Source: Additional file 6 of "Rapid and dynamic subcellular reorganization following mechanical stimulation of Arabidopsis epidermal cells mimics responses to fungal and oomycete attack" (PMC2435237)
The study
The authors gently touch the outer surface of living Arabidopsis thaliana cotyledon epidermal cells with a fine microneedle and film GFP-tagged cell components, to test whether plant cells respond to local physical pressure like that a pathogen might exert.

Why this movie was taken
It is one of the microtubule recordings, in which the contact point does not stay fixed because the needle drifts across the cotyledon surface. Plants express TUA6-GFP (GFP-tagged alpha-tubulin, green), which labels microtubules. The tungsten needle (tip 1–2 µm) blocks the view behind it and appears as a V-shaped dark shadow entering from the top; reflected light can show as a bright line marking the tip and is not tubulin. Single panel. Each image is a confocal projection of five optical sections through the cortical cytoplasm under the outer epidermal wall; 95 images, mostly about 30–40 s apart, from just before contact to 1 h 11 min later. No clock or scale bar is visible in the supplied frames.

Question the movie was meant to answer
Does the distribution of GFP-tubulin change after the cell surface is touched, and if so when, where, and how does it relate to the needle's position over time?

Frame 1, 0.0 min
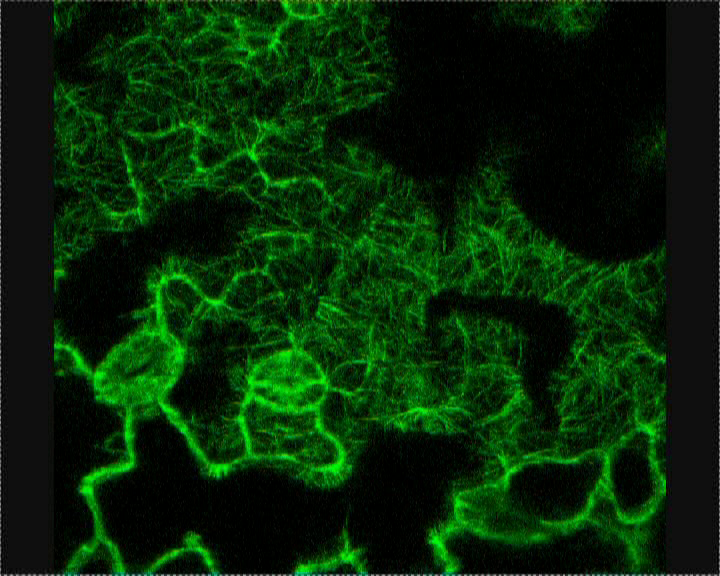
The cotyledon epidermis is at rest, its cells carrying dense cortical microtubule arrays before any visible response to touch. Lobed pavement cells interlock around paired guard cells. In each cell a thin layer of cytoplasm, pressed against the wall by the vacuole, holds microtubules just beneath the plasma membrane. TUA6-GFP is built into these polymers, so it shows them as fine filaments, while unpolymerised tubulin adds a diffuse haze.

From other work, cortical microtubules grow and shrink continually, guide cellulose deposition and tend to align with wall stress. A local push could therefore reorient them, depolymerise them or gather tubulin at the site. The needle mimics the pressure of a pathogen without its chemistry, and its drift tests whether a response follows the contact point.

Here the pavement cells have netlike arrays of mixed orientation, with no obvious focus of tubulin or cleared zone near the narrow needle shadow entering from above. Signal is stronger along cell borders and in the guard cells, probably because more cortex is seen edge-on there. Dark cell interiors bounded by bright borders are probably vacuole, where the optical sections pass below the outer cortex; these gaps and the needle's shadow should not be read as microtubule loss.

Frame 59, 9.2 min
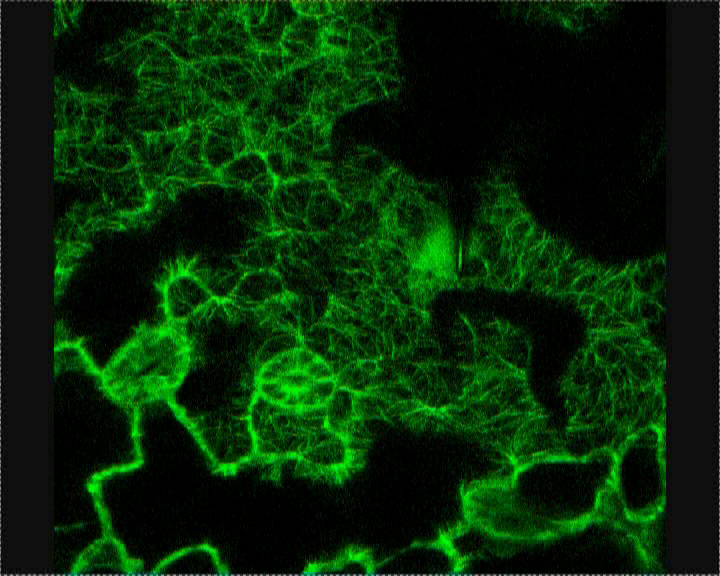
The touched pavement cell is responding locally: GFP-tubulin gathers as a diffuse patch beside the needle tip, where fine filaments were visible before. The patch is first clear at about 6 min, then brightens and spreads along one flank of the tip by 9 min. Farther off in the same epidermis, and in the guard cells, the microtubules remain filamentous, so this is not a general loss of polymer.

The smooth texture suggests that microtubules near the contact are shortening or breaking down and releasing tubulin subunits. Breakdown alone would redistribute label rather than add it, so cytoplasm has probably also thickened there, bringing in more soluble tubulin. In fungal and oomycete attack, cytoplasm similarly gathers beneath the contact site. Haze could also hide surviving filaments, so depolymerisation is not proven. The needle hides the contact itself, so the patch's one-sidedness may be partly shadowing. Changes in the outlines of distant cells probably reflect a small shift in focal depth.

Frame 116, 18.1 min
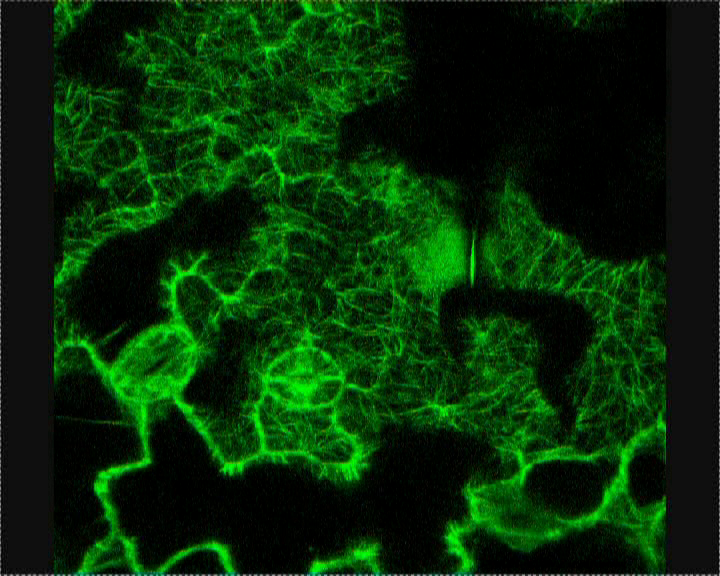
The touched pavement cell is sustaining its local response rather than recovering. The diffuse GFP-tubulin has broadened from a narrow strip into a rounded patch beside the needle tip, with few filaments resolvable inside it. Its growth is gradual, and a weaker haze shows on the tip's other flank from about 10 min, clearest near 13 to 15 min, which supports the earlier suspicion that the one-sidedness is partly shadowing.

Freely diffusing tubulin should disperse from a patch this small within minutes, so a patch lasting over 10 minutes suggests that something maintains it. Probably cytoplasm is being held or delivered there, perhaps along actin, while contact keeps microtubules unstable. Neither actin nor cytoplasmic volume is labelled here, and dense short polymers could also look smooth.

The tip has crept on by about a quarter of a stoma's length relative to the guard cells, but the brightest part of the patch moves much less, and the haze also extends back along the needle. So far the cell shows persistence where it was first touched more clearly than tracking of the tip. Surrounding cells and guard cells keep filamentous arrays, so the response remains local. A faint haze farther up the same flank is new, but could reflect focus.

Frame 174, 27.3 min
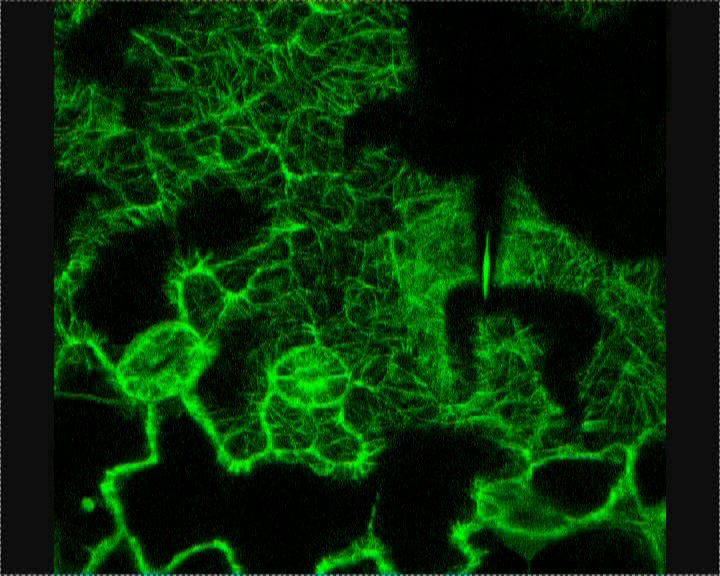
The touched cell is redistributing its response as the contact point creeps forward. The compact patch of GFP-tubulin beside the tip begins to loosen at about 20 min. Haze brightens on the opposite flank from 20 to 24 min, then weakens, while from about 24 min a diffuse band spreads ahead along the edge of the dark zone beyond the tip. The tip has advanced slightly that way relative to the guard cells, so the response probably follows the needle, although slow spreading through the cytoplasm could look similar.

Where the original patch was densest, the signal is now weaker and finely textured, and filaments are clearer on both flanks. Microtubules are probably re-forming, or surviving ones are emerging as soluble tubulin and cytoplasm move away. This suggests that the patch depends on ongoing local stimulation and is at least partly reversible. Guard cells and distant pavement cells keep filamentous arrays; small changes there probably reflect focus.

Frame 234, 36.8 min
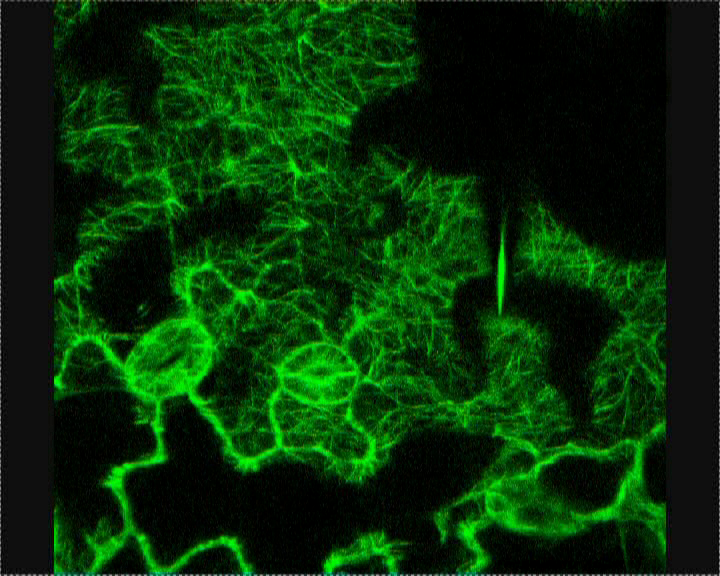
The touched cell mounts another burst of its response behind the advancing tip, then largely lets it go. Diffuse GFP-tubulin brightens on both flanks at 28 to 30 min. After a small focal step at 31.2 min it is strongest from 32 to 33.6 min, in a broad, fairly sharp-edged patch that covers the place where the first patch stood. The cell therefore still responds there after the tip has moved on, and the earlier loosening was not the start of steady recovery. The patch fades by 35 min, a narrower band lingers to about 36 min, and by 36.8 min filaments fill most of its place, with a weaker band left on the other flank.

Loss within about three minutes fits cytoplasm and soluble tubulin moving away while microtubules regrow or are uncovered; focus could contribute, but filaments nearby stay sharp.

Relative to the guard cells, the tip has moved across the dark gap to the cortex beyond, and now lies about one stoma's length from where it began. There a small haze appears by 35 min and brightens just ahead of the tip, while the old site clears. The response thus reaches the new contact, but after a lag rather than in step with the tip. The gap moves with the tissue, so it is probably a dip below the optical sections, perhaps at a cell border; whether a second cell is now responding remains uncertain.

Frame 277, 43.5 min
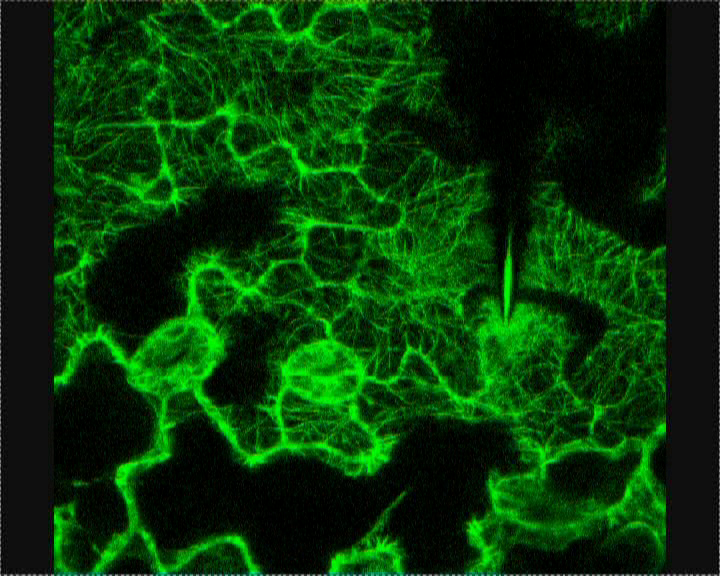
The cortex just ahead of the needle tip is now building a response of its own, while haze returns to the site the tip left behind instead of clearing steadily. GFP-tubulin by the tip is only a thin cap at 37.9 to 39 min and dims at 40.1 min. It then condenses into a compact patch by 42.4 min, with filaments blurred inside it but clear just beyond. This slow, halting start resembles the first response, probably cytoplasm gathering while local microtubules become unstable.

Behind the gap, diffuse signal regathers over the recovering filaments from about 38 min and forms a broad patch by 40.4 min. It then shifts along the flank, away from the needle and toward the nearby stomatal guard cells, and weakens by 42.4 min. It probably marks a moving mass of cytoplasm rather than a fixed zone of breakdown.

Between 42.8 and 43.5 min the focal plane shifts, exposing cell borders across the epidermis and narrowing the gap, so the patch's sudden breadth is partly optical. The gap was indeed a dip, and the newly visible walls suggest that the tip now presses on a neighbouring cell's lobe, making a second responding cell likely but not certain.

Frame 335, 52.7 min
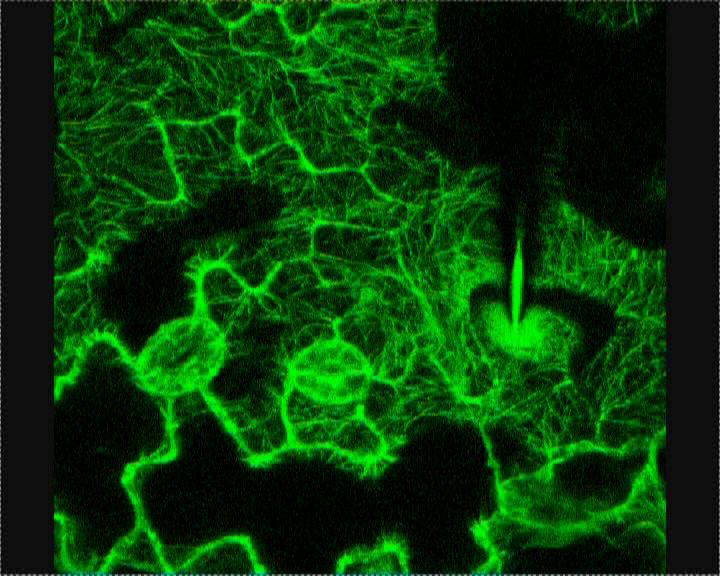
The cortex under the needle tip is now holding a strong, focused response, while diffuse cytoplasm in the area behind it keeps coming and going. The tip stays almost still relative to the guard cells, and the GFP-tubulin patch condenses by 46.5 min, brightens to about 51 min and remains dense at 52.7 min. Filaments disappear into its smooth core but persist just outside, so disassembly, if it is occurring, is confined to the contact. A patch that builds while the tip stays put supports local stimulation maintaining it.

Behind the gap, by contrast, a bright mass far from the tip at 45.1 min is gone by 46.5 min. Haze then collects along the gap's edge, peaking as a curved band at 51.1 min, and thins by 52.7 min to reveal long filaments. Such rapid turnover fits streaming cytoplasm carrying soluble tubulin past largely intact microtubules. The touched cortex probably traps or attracts cytoplasm that elsewhere moves on. Whether both areas belong to one cell remains unclear.

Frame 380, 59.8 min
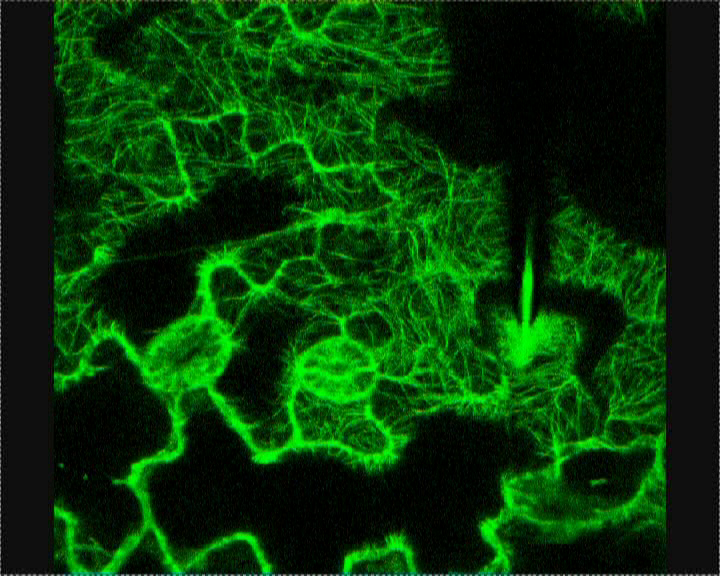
The cortex under the needle is sustaining its focused response, now about 15 minutes after it condensed. The tip barely moves relative to the guard cells, and the dense, smooth GFP-tubulin patch stays with it. The patch does change shape, bulging ahead of the tip at 55.1 min, spreading on both flanks by 57.4 min, and ending at 59.8 min with its brightest part at the tip, where reflection may add to it. Filaments persist immediately beyond its edge, so any microtubule breakdown remains confined to the contact.

Behind the gap, the curved haze is gone by 54 min, although a focal shift at 53.5 min probably explains part of that loss. Diffuse signal then appears briefly at a nearby cell corner and along the gap's edge, mostly gives way to clear filaments by 58.7 min, and faintly returns at 59.8 min. This again fits cytoplasm passing over a largely intact array, while the touched site retains it.

Far from the needle, a thin strand intermittently crosses a dark cell interior, probably cytoplasm spanning the vacuole. Such strands could carry soluble tubulin, but nothing here links this one to the touch.

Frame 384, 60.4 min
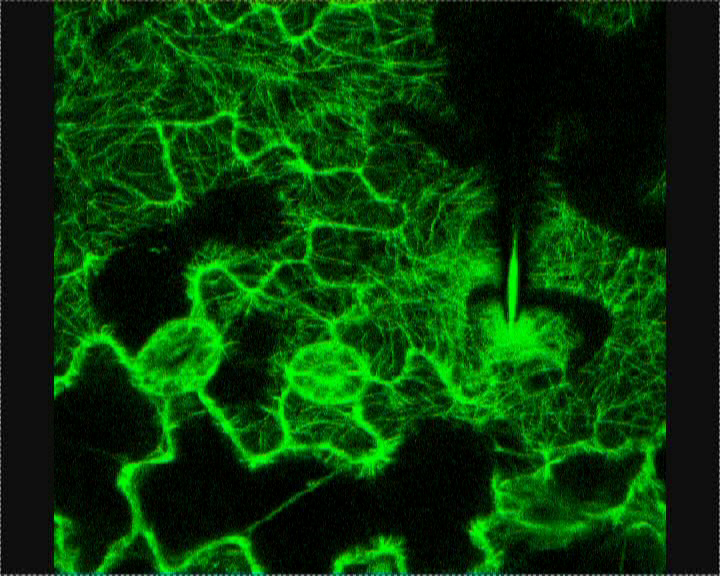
The cortex under the needle cannot be read at this moment, because this view repeats the one from about 49 min, out of order. Filament for filament it is the same epidermis, with the guard cells back where they lay some ten minutes earlier. The broad, frayed fan of GFP-tubulin around the tip, the haze beside the needle behind the gap, and the strand crossing another cell's vacuole therefore belong to that earlier time.

The last view in sequence, at 59.8 min, shows a dense, smooth patch at the tip with filaments just beyond it. Nothing here indicates that the patch spread, that the untouched cells rearranged their arrays, or that any transvacuolar strand moved.

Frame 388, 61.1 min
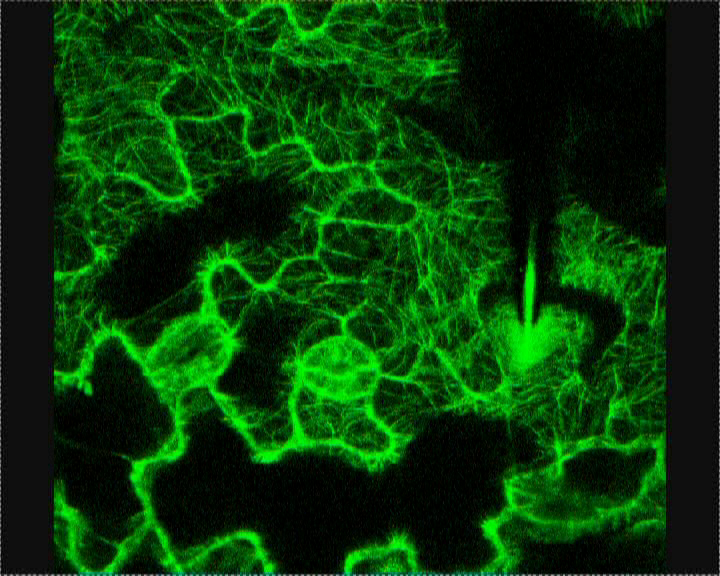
The cortex under the needle is still concentrating its response at the contact, and has gained a little on it. Up to 60.6 min the recording holds a repeat of an earlier view, so the useful comparison is with 59.8 min. Against that, the GFP-tubulin patch at 61.1 min remains densest just ahead of the tip but is somewhat wider on both flanks, and it has brightened by roughly 15% there while the guard cells have not. The tip keeps its place relative to the guard cells, so this needs no new needle movement. Cytoplasm has probably gathered a little more, and filaments remain visible just beyond it, so any microtubule breakdown is still local.

Behind the gap, one flank shows clear filaments while a diffuse band has appeared on the other, again suggesting mobile cytoplasm over a persistent array. Filaments in untouched cells have changed no more than usual over such an interval. Cell borders look slightly sharper, so a small focal change may contribute to the patch's new outline.

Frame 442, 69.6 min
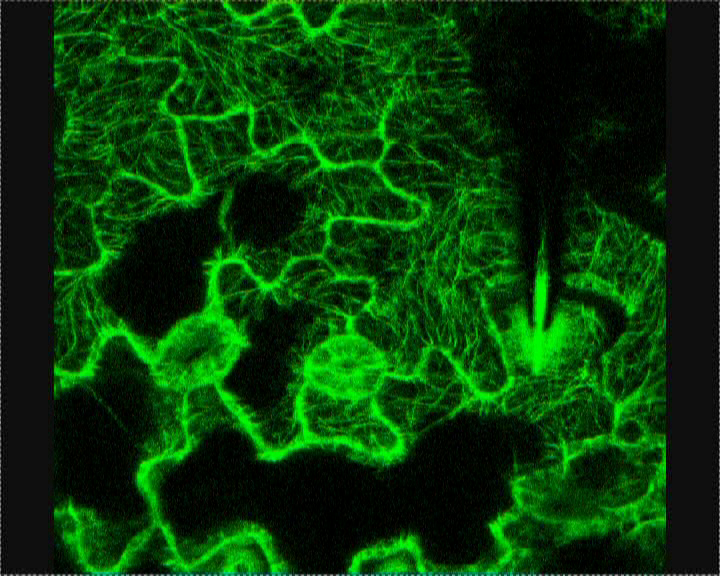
The cortex under the needle is still holding its response, about 23 minutes after this patch condensed, with no sign of adaptation while contact continues. The tip hardly moves relative to the guard cells. GFP-tubulin spreads from a wedge into a dense, rounded patch on both flanks by 65 to 67 min, then looks somewhat narrower at 69.6 min, yet it is as bright relative to distant cortex as before or brighter. Filaments remain just beyond it, so cytoplasm is probably being retained there and any microtubule breakdown stays local.

From about 68 min a slightly deeper focal plane exposes a cell border beside the patch, running from the nearby lobe up toward the gap. The patch lies across this wall from the area the tip left, making a second responding cell more likely; the patch's narrowing may be partly optical.

Behind the gap, haze on one flank thins by 63 to 65 min, exposing filaments, while haze gathers briefly on the other flank at 65 to 66 min. The first flank then turns hazy again along the gap's edge. This again fits mobile cytoplasm, although the final narrow band could be newly exposed wall-side cortex.

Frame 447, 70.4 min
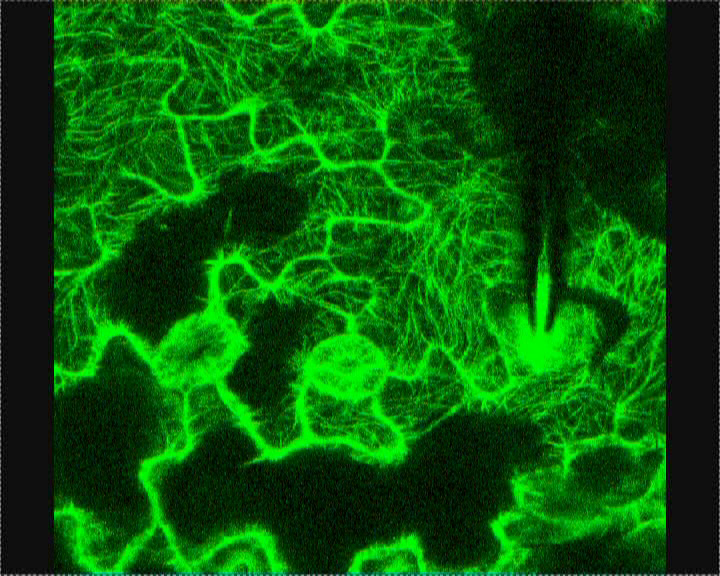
The cortex under the needle keeps its response, about 24 minutes after this patch condensed. Nothing visibly changes to 69.7 min. By 70.4 min the GFP-tubulin looks like a dense, smooth cap around an almost stationary tip, with filaments still resolvable just beyond it. Guard cells, distant cortex and even vacuoles brighten by nearly the same amount as the patch, so a changed detector setting explains almost all of the increase, and the denser core is not evidence of further gathering.

Behind the gap, the diffuse band is replaced by a mesh of clear, partly looped filaments. Because the wall beside the patch remains visible, passing cytoplasm now seems likelier than newly exposed cortex, though focus may contribute.

Overall, this movie supports a local, sustained response that re-forms, with a lag, at the new contact while the old site largely recovers its filaments. Microtubule breakdown within the patch remains probable, but haze could hide surviving polymer.

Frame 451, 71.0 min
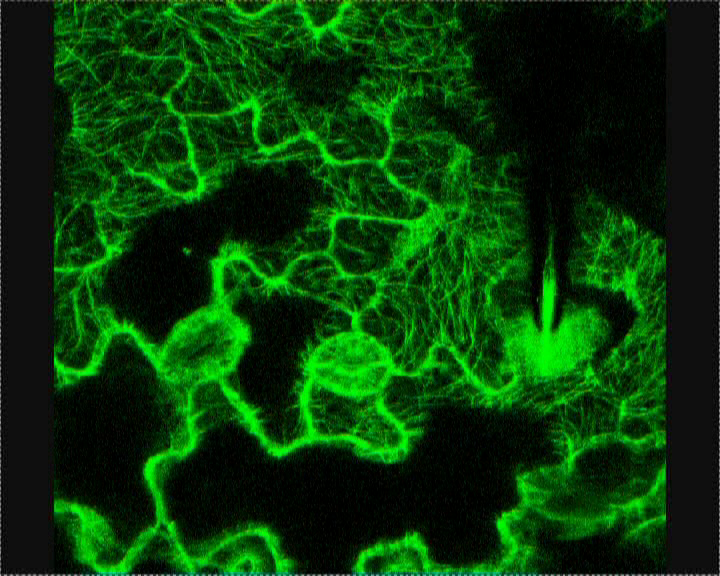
The cortex under the needle is still responding in this last view, about 25 minutes after the patch condensed. The tip hardly moves relative to the guard cells, while the GFP-tubulin cap becomes a broader, more even fan on both flanks, reaching toward the wall of the adjoining lobe. Vacuoles, distant cortex and guard cells return to their earlier brightness, but the patch just ahead of the tip stays about 10% brighter than at 69.6 min. Cytoplasm may therefore have gathered a little further, although reflection from the needle could add to it. The fan remains smooth, with filaments just beyond it, so any microtubule breakdown is still local.

Behind the gap, a diffuse mass now fills the cortex beside a cell corner well away from the needle, with a smaller one farther up, while long filaments remain clear nearby. These are probably cytoplasm carrying soluble tubulin in transit, since similar masses there came and went. The tissue has shifted several times farther than it usually does between neighbouring images and filament patterns differ in untouched cells, so refocusing or a longer gap than labelled probably contributes.

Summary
Cotyledon epidermal cells keep a netlike cortical microtubule array beneath the outer wall, and here they answer a touch by concentrating GFP-tubulin locally. The array is filamentous at 0 min. A diffuse patch is clear beside the needle tip by about 6 min, rounds up by 18 min and loosens from 20 min. It regathers over its original site at 32 to 33.6 min, after the tip has moved on, and largely clears to filaments by 36.8 min; haze returns there briefly at 38 to 41 min. Haze appears at the new contact, beyond a dip in the surface, by 35 min, condenses at 42.4 to 46.5 min, and stays there, changing shape, until 71.0 min.

Throughout, untouched pavement cells and guard cells keep filaments. Inside the patches filaments are hard to resolve, so microtubules are probably disassembling while cytoplasm rich in soluble tubulin gathers, much as intracellular compartments accumulate at fungal penetration sites (PMC9531028). Surviving polymer could be hidden, and cytoplasm is unlabelled. Behind the dip, haze comes and goes over filaments, probably as streaming cytoplasm.

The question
Yes, the distribution of GFP-tubulin changes after touch. It becomes diffuse and concentrated next to the tip within about 6 min (clear at 9.2 and 18.1 min). The first patch does not glide along with the needle: its brightest part barely moves while the tip advances (9.2 to 18.1 min). Once the tip is about one stoma's length away, the old patch gives way to filaments (36.8 min) while a new one forms at the tip (42.4 to 52.7 min) and stays there to 71.0 min. Timing and place are therefore answered clearly, and the response follows contact, but with a lag of minutes. The mechanism is answered only partly: the frames cannot separate microtubule breakdown from gathered cytoplasm, the needle hides the contact itself, and focus shifts (31.2, 42.8 to 43.5, 53.5 and about 68 min) alter outlines. The view at 60.4 min repeats one from about 49 min and carries no new information. In the study's untouched control cotyledon, filmed for 6 min, diffuse haze sweeps over the filaments but typically lasts about 20 s in one place and never much over 2 min. A patch lasting many minutes at the contact is thus unlike that background, although the control is a short, single-plane recording.

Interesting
1. Diffuse masses form and vanish away from the needle, some within about a minute (45.1 min; another present at 71.0 min). They resemble the moving haze in the untouched control, so they are probably ordinary cytoplasm in transit, which the touched site retains. Moderate confidence, as focus may contribute. Test: image free cytosolic RFP with TUA6-GFP in full stacks, with and without an actin inhibitor.

2. The first patch waned and regathered before clearing, whereas the second lasted about 25 min. In the companion microtubule recording the haze also spreads out, and filaments become clearer beside a tip that remains in view, so persistence varies between cells. Needle drift, contact force or cell sensitivity may set it. Low confidence, since force is unmeasured. Test: apply controlled force with a calibrated probe, holding or withdrawing it, across many cells.

3. A cell wall appears to separate the two response sites (43.5 min and from about 68 min), so a second cell may have responded independently to its own contact. Moderate to low confidence. Test: outline cells with a plasma-membrane marker while moving the needle across a known border, and check whether the neighbour responds before contact.

